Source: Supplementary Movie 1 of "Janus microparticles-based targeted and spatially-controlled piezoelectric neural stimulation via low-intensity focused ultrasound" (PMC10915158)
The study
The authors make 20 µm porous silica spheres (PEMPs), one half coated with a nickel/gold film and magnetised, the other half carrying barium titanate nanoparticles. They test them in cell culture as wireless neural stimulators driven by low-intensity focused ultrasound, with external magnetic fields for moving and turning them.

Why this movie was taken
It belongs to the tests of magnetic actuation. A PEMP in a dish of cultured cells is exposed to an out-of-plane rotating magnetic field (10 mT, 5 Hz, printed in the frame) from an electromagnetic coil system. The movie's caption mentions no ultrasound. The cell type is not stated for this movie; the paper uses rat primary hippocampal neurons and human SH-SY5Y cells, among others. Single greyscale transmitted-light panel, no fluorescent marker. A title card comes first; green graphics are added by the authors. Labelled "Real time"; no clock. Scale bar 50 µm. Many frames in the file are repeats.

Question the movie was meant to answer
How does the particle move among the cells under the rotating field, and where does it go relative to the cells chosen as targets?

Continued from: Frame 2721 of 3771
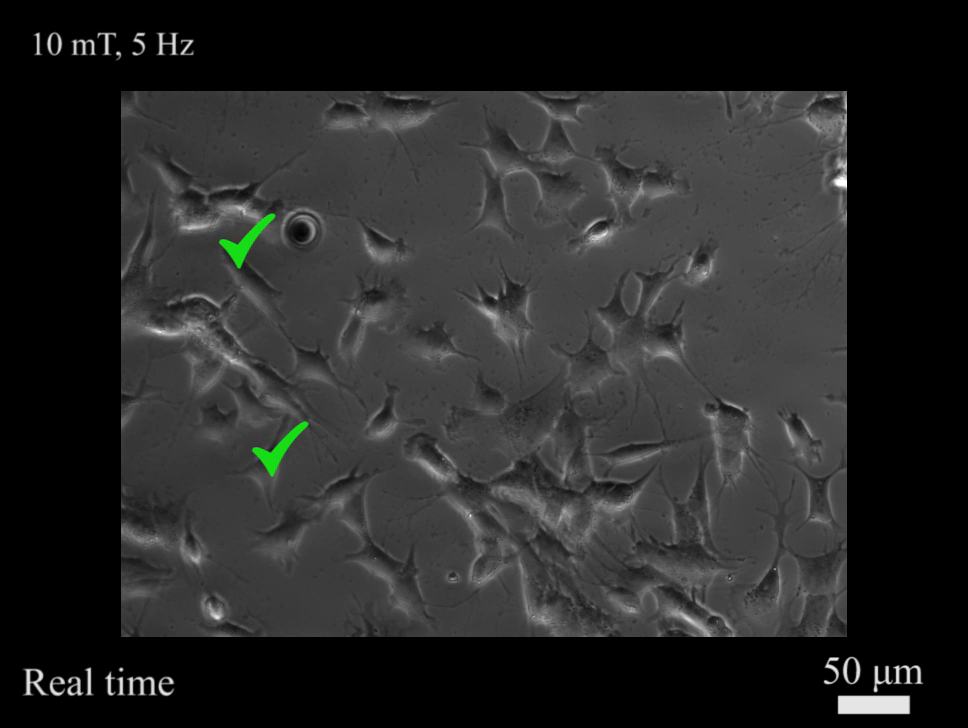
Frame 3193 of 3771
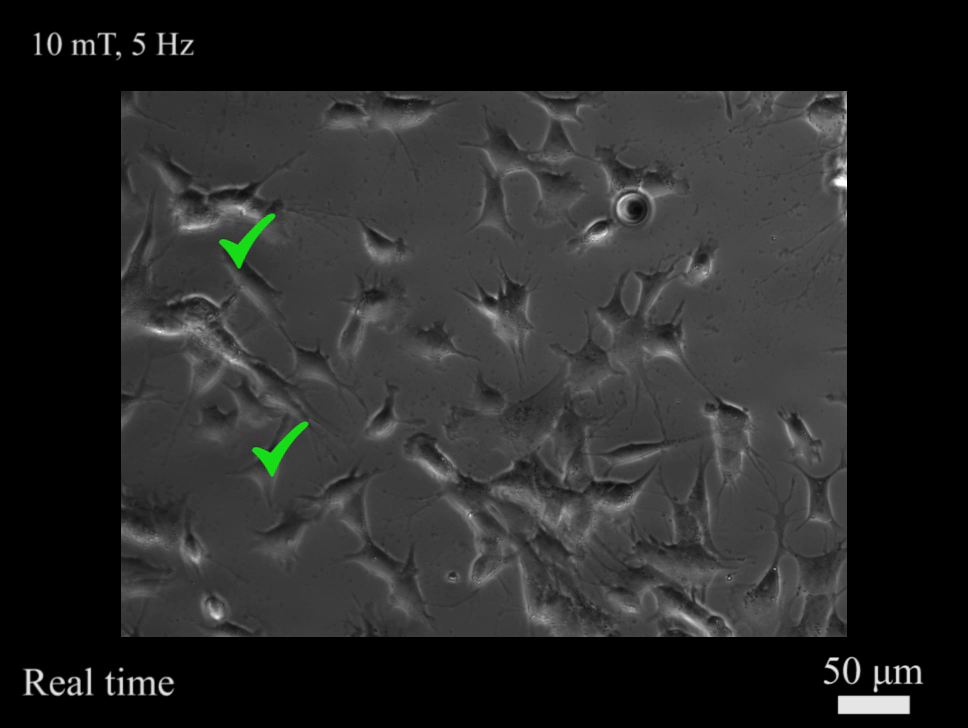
The cells let the particle cross most of the culture, about 220 µm in a direct line, without visibly losing shape or anchorage. It follows the fine processes bridging the second target to a small neighbouring cell, brushes that cell's tip, crosses open substrate, then rolls over the foot of a star-shaped cell. The bridge and foot remain intact afterwards, extending the evidence for low-damage passage to very thin processes, probably because they lie low and the slipping particle grips them little.

Progress is fairly even over substrate and foot alike, 30 to 36 µm per second, so a thin process adds little resistance. The particle slows to about 20 near a compact, bright-edged cell, passing around one side before curving between it and a spread cell. The taller cell could deflect it, but steering towards the last target fits as well. The cap turns throughout the journey, except for a halt of about 0.4 seconds in the gap beside the spread cell, when it shows one face; turning and travel then resume together.

The compact cell stays in place. No third tick has appeared, so contact near these cells is not yet confirmed arrival.

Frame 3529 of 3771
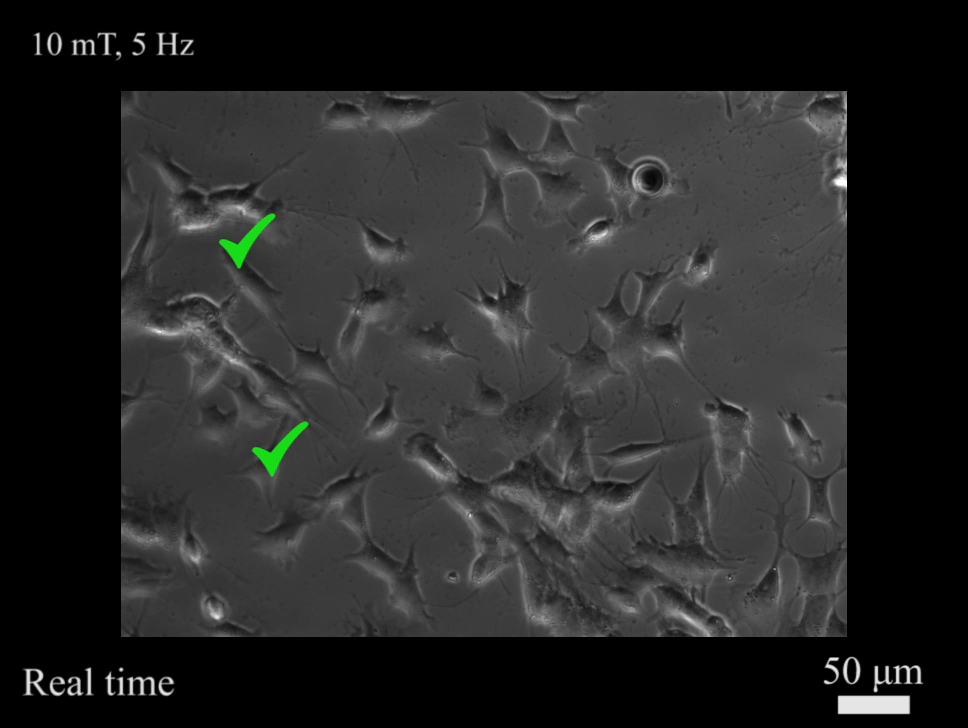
The spread cell beside the compact one now carries the particle over its body, keeping its outline and its thin process intact throughout. The particle first moves about 28 µm along the cell's near side, pauses, and returns some 32 µm. Next it crosses the cell to its far edge, about 32 µm, pauses, then doubles back about 14 µm and settles on top, a net shift of only about 25 µm. Such repeated reversals, separated by pauses in which the cap holds nearly one face, favour stepwise steering over my earlier idea that the compact cell deflected it. Passage in both directions over the same cell suggests that its cortex and adhesions withstand rolling from either side.

The cap then keeps the same face for more than a second while free specks in the medium still jiggle, so the drive is paused or static. This overshoot, return and stop resembles the second arrival. The particle rests about 8 µm from the centre of the circle drawn at the start, on the bright seam where the cell may be two touching cells. The spread cell is therefore probably the last target, though no third tick has appeared. If so, the particle is close enough for local stimulation, but any electrical response remains untested here.

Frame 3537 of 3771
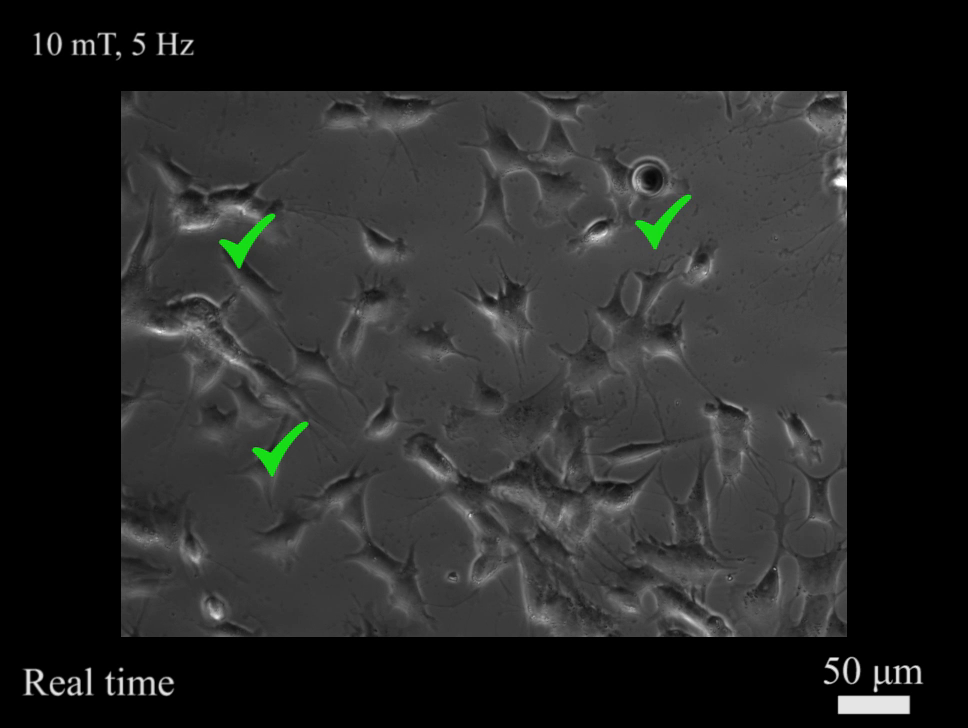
The spread cell now holds the parked particle on its body without visible deformation, and the authors' third tick settles the arrival I had inferred. All three marked targets have been reached. The circle drawn at the start lies over this spread cell and leaves out the compact one, so the spread cell, or the pair it may consist of, is the target.

Neither position nor cap pattern changes, so the particle is simply resting with the drive paused or static, and this adds little about cell mechanics. Contact with the cell would probably suit local stimulation if the barium titanate half faces its membrane, but the cap's orientation here does not establish that. Across the route, the cells have kept their outlines and anchorage, which supports gentle delivery; membrane voltage, calcium and later survival remain untested.

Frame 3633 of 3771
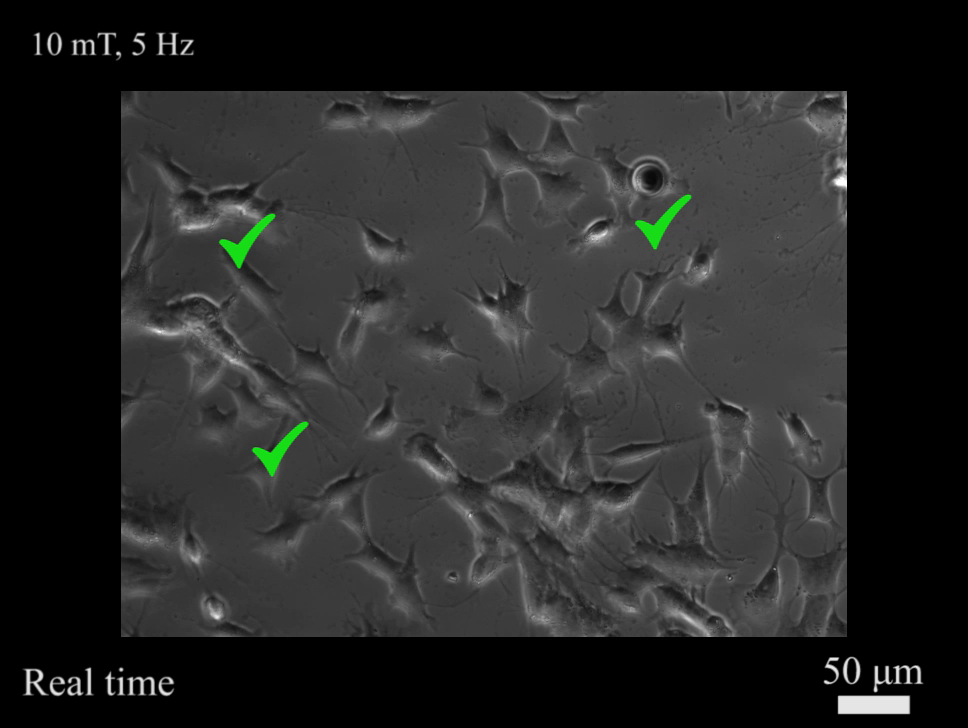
The spread cell and the particle resting on it show no visible change: the particle keeps its place to within about half a micrometre and the same cap pattern, and the cell's outline and processes stay as they were. Free specks in the medium keep jiggling, so the recording is live. A 5 Hz field would turn the cap about eight times across this stretch, so the drive is paused or static.

The cell's cortex and adhesions are bearing a resting load without retracting or rounding up, and the particle is not sliding off. This stillness is not evidence of firm binding, because no drive is seen pulling the particle away. Unlike the first two targets, this one has not been tested by a departure, so whether this contact is equally weak remains open.

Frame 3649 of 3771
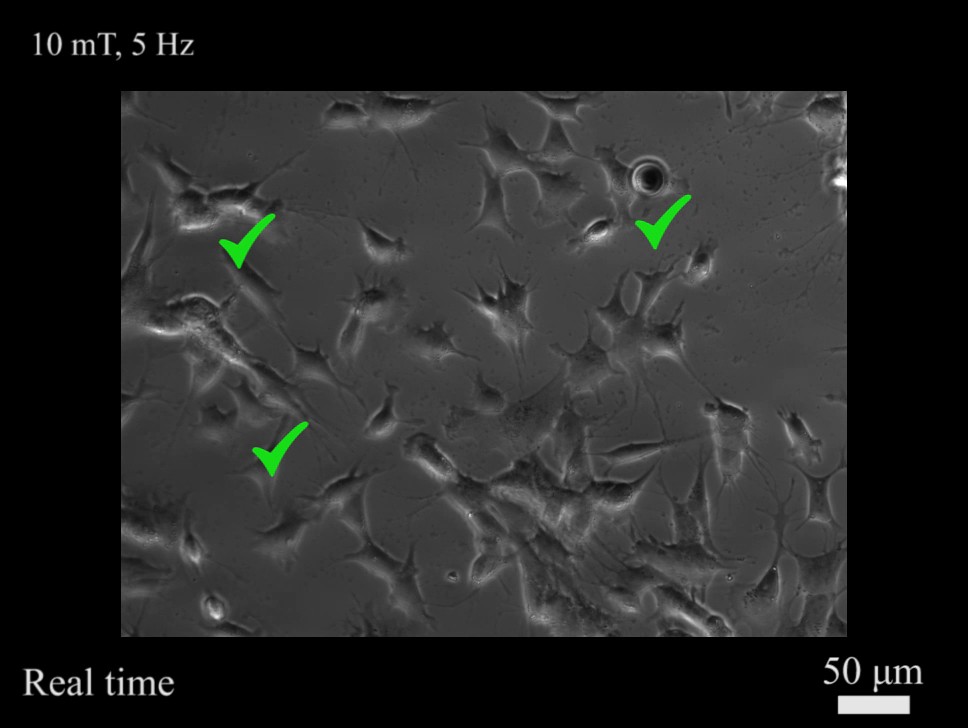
The spread cell and the particle resting on it again show no visible change: the cap pattern is the same, and the cell's outline and thin process stay in place. The drive is still paused or static, so this adds nothing about how firmly they are in contact.

The cells visited earlier are more informative. The bundle at the first target, the cluster at the second and the fine processes bridging from it to the small neighbouring cell all keep their shape well after the particle left, about 35 seconds for the first target and nearly 20 for the second if the file runs at 60 frames per second. The ticks hide small parts. Cells whose adhesions or cytoskeleton had been badly disturbed could retract processes or round up with some delay, and none is seen doing so here. The follow-up is still short, so slower injury, membrane leakage or calcium responses cannot be excluded.

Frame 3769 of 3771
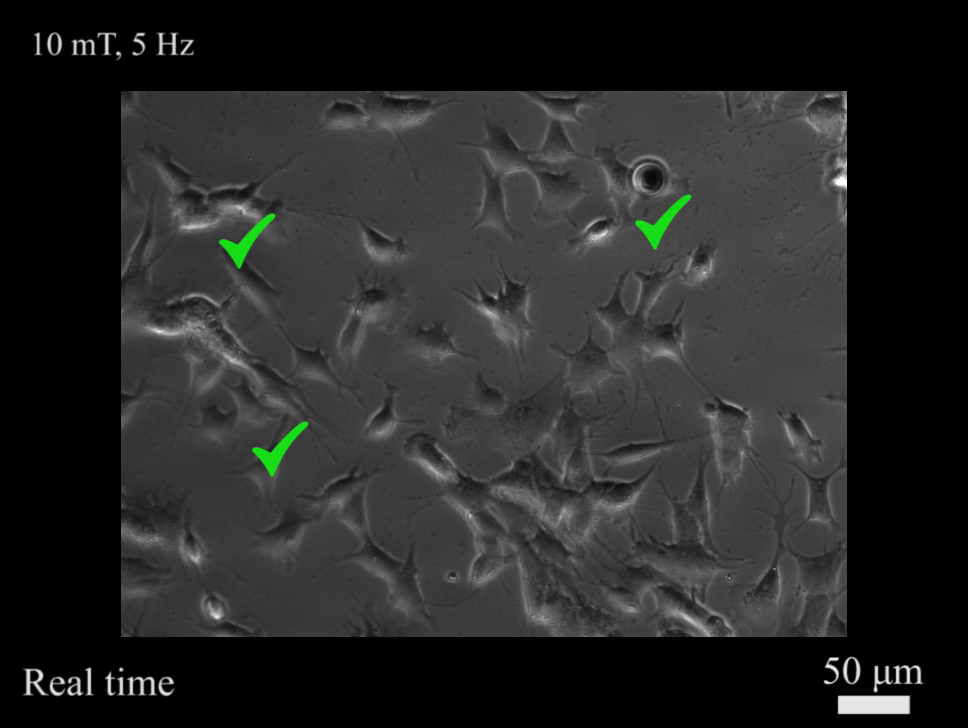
The cells and the parked particle end the movie unchanged: the particle stays on the spread cell with the same cap pattern, and the bundle, the cluster and its fine bridging processes keep their outlines. Free specks in the medium still jiggle, so the stillness of the cells is real and adds two seconds to the follow-up of those visited earlier. The third contact still has no release test.

Taken together, the culture let the particle roll over cell bodies and thin processes to three targets and leave two of them, with no cell visibly torn, dragged or detached. Cell detail along the route has shifted no more than detail far from it, about 0.1 µm. Strong cell anchorage, a roller that mostly slips, and weak, brief contact probably explain this. The movie supports steerable delivery to cells, but leaves their electrical response, membrane integrity and later survival untested.

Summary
Adherent cells act as soft, anchored ground for a particle driven from outside. The field turns its magnetised cap, and drag near the dish or cell surface turns part of that rotation into travel. No clock is shown; times in seconds assume 60 frames per second, the rate at which the cap's rhythm matches the printed 5 Hz. The view before about frame 460 is a held image; afterwards the recording is live, including the parked stretches. The particle starts moving near frame 495, crosses a spread cell and the piled cluster (937), and stops where a bundle ends beside a flat cell (about 1200), ticked at 1249. It leaves near 1520, climbs a second cluster, overshoots, returns and settles (by 2087), with the tick present by 2261. It leaves near 2420, crosses thin processes and open substrate (3193), and settles on a spread cell (about 3440), ticked at 3537. Each rest lasts five to six seconds. The cells keep their outlines and positions throughout, probably because their cortex and adhesions far exceed the particle's small load and its weak, brief contact.

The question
The particle moves by steered rolling with much slip. Its cap turns about five times per second, yet it usually covers only 25 to 40 µm per second, about a tenth of slip-free rolling. Published expressions for a sphere turning near a wall give that ratio for a fluid gap near 0.1 µm (PMC10290129), so it probably rides on a thin film instead of gripping. Speed is similar over cells and bare substrate, with a clear slowing at the second cluster's flank. Travel comes in bursts: at each halt and target the cap shows nearly one face, so the rotation is stopped and the particle parked. It reaches all three marked sites, resting 8 to 11 µm from the centre of each circle. These mark cells or small groups: the flat cell and bundle tip, the cluster, and a spread cell that may be two. Whether the parked field is static or off is not shown, and stimulation is not tested.

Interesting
First, the cells at the first two targets release the particle without visible stretching after five to six seconds. Adhesion may need longer: cells in other work began pulling on ligand-coated beads only after about 30 seconds (PMC3556026). I am fairly confident of the clean release, less so of the cause. Pull-off force could be measured after seconds, minutes and hours of contact, with a membrane dye to detect wrapping.

Second, because the particle slips about nine-tenths of each turn, it must shear the fluid over every cell it crosses, most of all where it slows to about 10 µm per second at full turning on the second cluster's flank (1758–1800). This could open mechanosensitive channels and confound later ultrasound tests; the slip is measured, the channel effect is a guess. Calcium imaging without ultrasound, with and without the channel blocker GsMTx4 and using particles lacking barium titanate, would test it. Parking stops the rotation, so stimulating only while parked would reduce the problem.

Third, fine processes survive passage, including those bridging from the second cluster (3193). Cell detail along the route shifted no more than detail elsewhere, about 0.1 µm. They may lie low and be well anchored. I am fairly confident that they remain intact, but not that they are functionally unharmed. Live actin and microtubule imaging, a membrane-leak dye and hours of follow-up would show hidden damage, and neuronal markers would establish whether they are neurites.

